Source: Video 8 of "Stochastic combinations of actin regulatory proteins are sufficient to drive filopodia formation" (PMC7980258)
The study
The authors examine how actin regulators are distributed in filopodia, and how this relates to filopodial length and dynamics, using living Drosophila embryos, a cell-free system of filopodia-like structures made with Xenopus egg extract, and mathematical modelling.

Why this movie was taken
It is part of the in vivo work on Fascin, a protein that bundles actin filaments, in filopodia of epidermal leading-edge cells during dorsal closure. The embryo is stage 15, genotype GFP-fascin, en-Gal4;UAS-cd8mCherry. Fascin carries GFP at its endogenous gene (knock-in; cyan). The membrane marker CD8-mCherry (magenta) is driven by engrailed-Gal4, used for leading-edge cells. The caption does not state the colours; they are taken from the matching figure. Single panel; each frame is a maximum-intensity projection of a laser scanning confocal z-stack (7-11 sections, 0.5 µm apart, per the methods). Frames are 15 s apart, 40 frames, about 10 min; no clock is printed. Scale bar 10 µm.

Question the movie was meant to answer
Where is Fascin found in filopodia of a living embryo, and what does its signal do over time in individual filopodia?

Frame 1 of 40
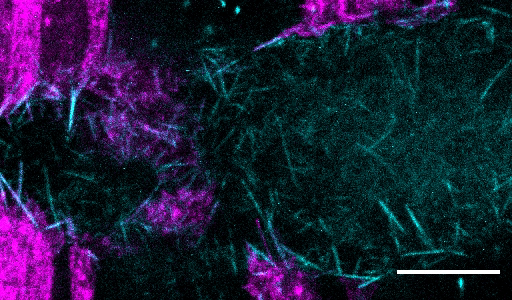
During dorsal closure, two epidermal sheets advance toward each other over the amnioserosa, the thin tissue covering the embryo's back. In other work, their leading-edge cells have been shown to use actin cables, filopodia and lamellipodia to advance, find matching partners and zip the seam. A filopodium is pushed out by actin filaments growing at its tip, and Fascin cross-links these filaments into a stiff parallel bundle. Because Fascin binds and unbinds quickly, its signal could change as a filopodium grows, pauses or shrinks, and the movie can test this filopodium by filopodium.

Here closure is unfinished: engrailed-expressing cells, marked by CD8-mCherry, face each other across a gap of roughly 10 µm at the narrower end, and much more at the other. Their edges already carry filopodia. GFP-Fascin runs along the shafts rather than sitting only at the tips, and its level differs between neighbours: one spike from the upper stripe is far brighter than those nearby. Fascin-positive rods without CD8 also occur, as expected because every cell carries the knock-in; many lie over the gap and probably belong to amnioserosa cells. The patchy CD8 within the gap is of uncertain origin, perhaps thin lamellae. A single frame cannot show which protrusions are growing.

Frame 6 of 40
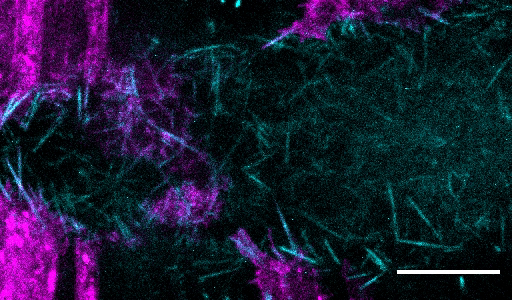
The leading-edge cells are turning over their filopodia within tens of seconds, while the gap at the narrow end closes by only about 1 µm in these 75 s. The brightest upper filopodium there gives a first sequence: GFP-Fascin falls by roughly a quarter along the shaft by the third frame, while both length and CD8 signal hold steady; from frame 5 the tip draws back, and CD8 falls as well, leaving a shorter, fainter spike beside a second strand. Fascin loss before shortening would fit a bundle loosening as its filaments depolymerise. The steady CD8 argues against tilting out of the imaged slices as the cause of the early dimming, and bleaching alone is unlikely, because nearby filopodia on the same edge gain Fascin.

Other filopodia behave differently: two long ones from the opposing stripe persist, still Fascin-rich along their shafts. At the wider gap, a lower-stripe cell pushes out a broad CD8-rich protrusion, probably a lamella, with only faint Fascin streaks. Fascin rods rearrange within the CD8 patch in the gap, so it is active, but its origin remains unclear.

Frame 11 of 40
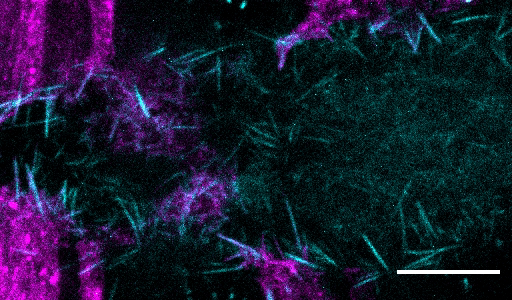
The leading-edge cells are converting one protrusion type into another, and Fascin follows the switch. At the wider gap, the lower-stripe lamella forks into two prongs at frame 7, which draw together into one long, pointed filopodium by frame 9, about 45 s after the lamella was broadest. GFP-Fascin, only faint before, builds up along its shaft as it narrows and persists. Probably its branched actin is being gathered into parallel filaments that Fascin can bind, and the two prongs' bundles may have zipped together. The upper-stripe cell across the gap does roughly the reverse: its Fascin-rich spike shortens, the tip spreads into a blunt lobe, and a CD8-rich prong with less Fascin toward its end emerges in a new direction. Shortening and Fascin loss overlap here, so this case does not show which comes first.

Within the gap's CD8 patch, diffuse Fascin strands give way to one bright, straight rod, as if bundles were merging or recruiting more Fascin. Near the narrow end, a CD8-poor filopodium gains Fascin as it lengthens, while the opposing long pair persists, one strand fading. The gap remains open.

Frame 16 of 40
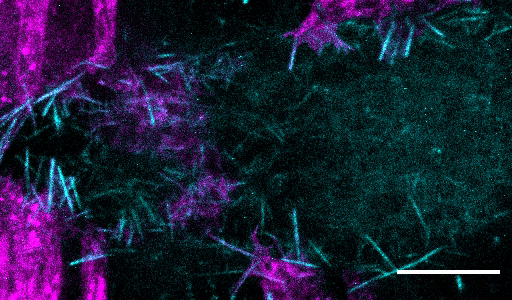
The leading-edge cells keep rebuilding their protrusions, and Fascin is again recruited as thin shafts form. Across the wider gap, the upper-stripe prong whose end had little Fascin lengthens by less than 1 µm and narrows over the first 30 s. GFP-Fascin rises as it does so, then keeps strengthening after extension stops and even as the tip draws back slightly. Fascin enrichment thus overlaps extension and outlasts it, probably because actin filaments must align before it can bundle them. Farther along that edge, a faint CD8-bearing lamella resolves into several parallel Fascin spikes, which supports bundles forming within a sheet. The lower-stripe cell's older filopodium persists while a small flap on its flank narrows into another spike.

The rod in the gap's CD8 patch first stretches into a longer, thinner strand, then dims and shortens, though it is still present at frame 16; drift out of the imaged slices could contribute. At the narrow end, lower-edge filopodia pivot and cross before separating, and a CD8-poor neighbour becomes longer and richer in Fascin. No lasting contact across the gap is evident.

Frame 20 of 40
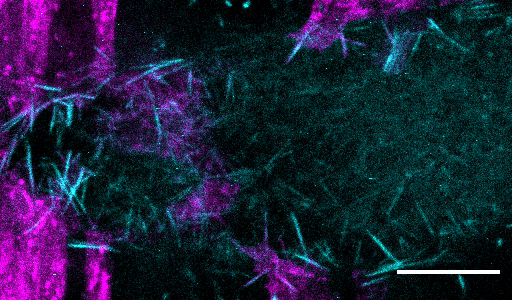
The leading-edge cells begin to close the narrow end: at its far edge the two CD8-marked sheets come almost together within a minute, so zipping has reached the field. In other work, filopodia and lamellae make the first contacts during zippering (PMC5339884). Just ahead, lower-edge filopodia pivot into crossed arrays, and one comes close to an opposing strand, though the projection cannot prove contact.

On the upper edge of the wider gap, the parallel Fascin spikes converge over the first 30 s, and by the end they form a broad CD8-bearing protrusion reaching slightly farther into the gap, with Fascin densest along one side. Probably neighbouring bundles slide together at their roots while membrane fills between them.

The lower-stripe cell's older filopodium loses Fascin as it draws back. Its new CD8-rich spike straightens and lengthens into line with a CD8-poor Fascin strand that was already there, and the strand then fades while the CD8 spike remains. Whether they shared a bundle is unclear. In the CD8 patch the dimmer rod persists, and along the patch's upper margin short strands give way to a longer Fascin-rich rod.

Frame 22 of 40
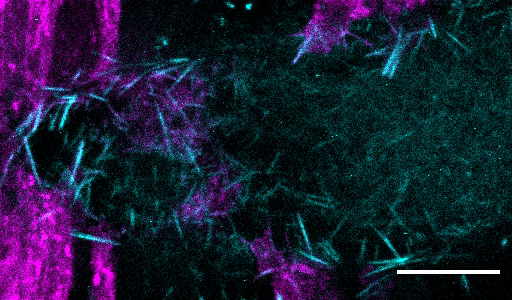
At the narrow end, leading-edge cells zip forward while resolving their crossed filopodia into fewer, stronger bundles. The front where the two CD8 sheets meet advances by more than 1 µm in 30 s. Just ahead of it, the filopodium that came close to an opposing strand now meets it end to end at an angle. Its tip stays put while its base shifts with the cell sheet, hinting at tethering, which the projection cannot prove. Beside it, two adjacent CD8-bearing strands first run side by side, then one straight, Fascin-rich filopodium stands in their place while an adjoining arm disappears. They probably merged, though one may simply have gained Fascin as the other collapsed.

Across the wider gap, the upper edge's broad protrusion resolves into two parallel Fascin bundles, with less CD8 membrane between them and a new side spike, so webbing looks reversible within about 30 s.

The lower-stripe cell's CD8 spike holds for 15 s after the Fascin strand along it has faded, then shortens and broadens. Scant bundling may have left it less stable, but one case is weak evidence.

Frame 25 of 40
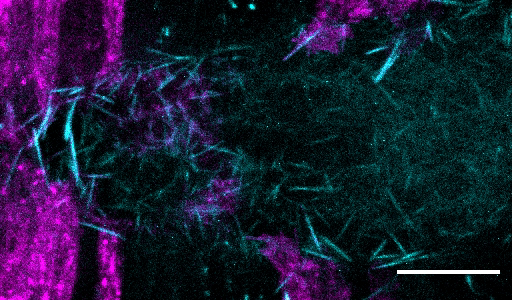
At the narrow end, opposing leading-edge cells bring a second pair of filopodia together across the gap, while behind the first pair their CD8 membranes already meet and the zipping front moves on by about another 1 µm. The upper edge's two parallel Fascin strands close into one thick bundle within 30 s. Meanwhile the lower edge's straight, Fascin-rich filopodium swings toward them, and in the last 15 s the two align into a nearly continuous Fascin span. Pivoting at the base probably widens the filopodium's search. Overlap in the projection could mimic contact, but the neighbouring angled pair stays joined throughout, right at the front, which strengthens the tethering idea.

Bundles also coalesce across the wider gap, where the upper edge's two parallel strands become one tilted shaft. Lateral contact probably lets Fascin link adjacent filaments, though rotation could simply superimpose them.

The upper-stripe cell keeps its Fascin-rich spike while its lamella broadens beside it and its thin side prong disappears. The Fascin-poor lower-stripe spike has given way to a broad, sideways-pointing lamella, consistent with weak bundling. In the CD8 patch, the persistent rod finally gives way to a mesh of short strands.

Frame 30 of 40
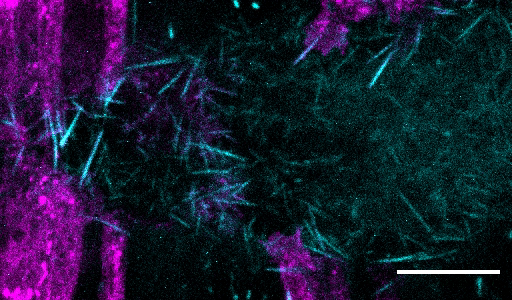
At the narrow end, the leading-edge cells' second filopodial contact fails while zipping goes on: the front where the CD8 sheets meet advances about 2 µm in 75 s. The nearly continuous Fascin span is still aligned at frame 26, but 15 s later its halves part: the upper filopodium has swung away, and the lower one then pivots the opposite way over the next 45 s. Both stay straight and Fascin-rich, so any adhesion was probably weak; equally, the span may only have been overlap in projection. Fascin thus reports an intact bundle, not a successful contact.

The angled pair does the opposite. Its kink straightens by frame 27, and its strands then lie side by side as the sheets close in around them, perhaps because the filopodia slid past each other or came under tension. That fits tethering just ahead of the seam, unproven.

In the CD8 patch, the mesh resolves into straight Fascin rods, splayed at its lower end by frame 30. Along the wide gap's lower margin, crossed strands consolidate into one long bundle. The lower-stripe lamella pulls back to a blunt, Fascin-poor lobe with a short CD8-rich finger at one corner, while the upper-stripe spike shortens slightly and dims.

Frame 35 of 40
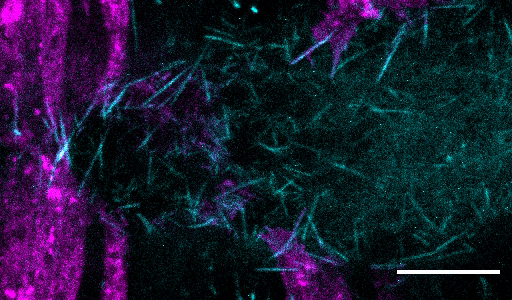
At the narrow end, the leading-edge cells gather filopodia into a shared junction at the tip of the zipped seam, whose advance now slows. The upper filopodium that left the failed span meets the angled pair, and over about 45 s the strands converge into a bright, Fascin-rich knot, while a new CD8-bearing strand extends toward it from the upper edge. Overlap accounts for part of the brightness. CD8-bright puncta gather in the lower sheet beside it, perhaps internalised membrane. The former partner loses more than half its Fascin in 75 s without shortening. Fascin loss can thus again come before any retraction, but here CD8 falls too, so thinning or tilting out of the slices could contribute.

Across the wide gap, the lower-stripe lobe's CD8-rich finger is absorbed into a widening corner, Fascin forms diagonal bundles there by frame 32, and a spike then projects along the same line. The lasting spike was probably bundled within the lamella first. The upper-stripe lamella instead draws out a CD8-rich, Fascin-poor prong beside its older, lengthening Fascin-rich spike. Thus Fascin enrichment can precede or lag extension, even in cells sharing the same gap.

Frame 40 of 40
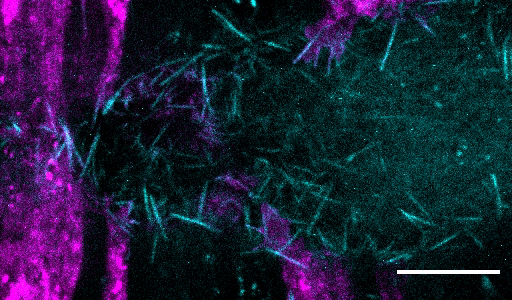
At the narrow end, the leading-edge cells have closed their sheets around the shared knot, which loosens without letting go. Over about 45 s the compact junction opens into an inverted V of straight Fascin-rich strands. By the end, the arm over the lower sheet has dimmed, while another reaches down to the lower-edge filopodium. CD8 membrane now lies behind and around the joined strands, so they are probably being taken into the seam, though overlap still limits proof of adhesion. That filopodium, the failed span's former partner, regains only a little Fascin and its visible shaft ends about 1 µm shorter, so its earlier dimming did come before a modest retraction.

The upper-stripe lamella takes up its Fascin-poor prong: it gains Fascin, then becomes one of several short ribs in a comb-like edge, probably as parallel bundles assemble within the sheet. The lower-stripe lobe loses its spike, then in the last 30 s pushes a broad, Fascin-poor wedge about 2 µm into the gap over a bright basal bundle, so membrane can advance without dense Fascin. Nearby CD8-poor protrusions brighten as straight rods.

Over ten minutes, Fascin labels whole shafts and tracks bundling, with no fixed relation to growth or retraction.

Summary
During dorsal closure, epidermal leading-edge cells send actin-filled protrusions over the amnioserosa. Fascin cross-links parallel filaments, so GFP-Fascin mainly reports bundling. At 0 min, CD8-mCherry-marked engrailed cells faced each other across a gap, roughly 10 µm at the narrow end, with filopodia of very unequal Fascin content. Within 75 s one bright filopodium dimmed, then shortened. By 2.5 min a lower-stripe lamella had narrowed into a Fascin-rich spike, while the upper-stripe spike opposite became blunt and branched. Between about 4 and 6 min, neighbouring bundles converged into webbed protrusions, separated and joined again. From about 4.5 min the marked sheets zipped together at the narrow end: between 4.75 and 7.25 min the front moved nearly 5 µm, about 1 µm of it shared tissue drift, then slowed. Filopodia met just ahead of it from about 5 min. One apparent contact parted after 6.25 min; the other became a knot by 8.5 min, then opened into joined strands as membrane closed around it. The wider gap stayed open; its upper-stripe lamella ended as a comb of short ribs and its lower-stripe lobe as an advancing, Fascin-poor wedge.

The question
The movie answers the question partly. Location is clear: Fascin lies along filopodial shafts, not only at tips, and its level varies between neighbours (frames 1, 11, 22, 30). Over time, individual filopodia gain and lose it within tens of seconds, without a fixed order relative to length. Fascin fell before shortening in frames 1-6, while CD8 on the same shaft held steady until the tip drew back. Another filopodium lost more than half its Fascin before shortening by about 1 µm (frames 30-40), but its CD8 fell too. Fascin rose during and after extension in frames 11-16, and formed bundles inside a lobe before a lasting spike emerged in frames 31-35. Projection, tilting, bleaching and 15 s sampling prevent a general rule; that needs tracked, intensity-corrected filopodia.

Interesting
1. The narrow stripe segments near the closing end start offset by about 1.3 µm and line up by about frame 30, measured away from the edge. The broad stripes' borders stay about 1.2 µm out of step. The shift comes with the lower sheet's unlabelled strip between its two stripes widening from about 1.7 to 3 µm. In other work, cells switch on Engrailed and intercalate at this boundary (PMC2882433), and fusing fronts adjust their width to align segments (PMC6469929). The narrow stripe is perhaps such a "mixer" cell. I am fairly sure of the shift, not of its cause. Laser-cutting the joined filopodia would test whether they pull; tracking cell outlines would test intercalation.

2. Lamellae and filopodia interconvert, and bundles arise within sheets as ribs (frames 11, 22, 40). This suggests a shared actin network reorganised by bundling. I am confident of the shape changes, less so of the mechanism. Imaging an Arp2/3 reporter with Fascin, then inhibiting Arp2/3 acutely, would test it.

3. Fascin rods repeatedly assemble and rearrange over the gap, including in a CD8-bearing patch that loses most of its CD8 by the end. The rods may be amnioserosa bundles. The stripes fade much less, so bleaching alone does not explain the loss; membrane loss or movement out of the imaged slices could. Origin is uncertain. An amnioserosa-specific membrane marker and full z-stacks would identify the cells; amnioserosa-specific Fascin knockdown would test the rods' role.

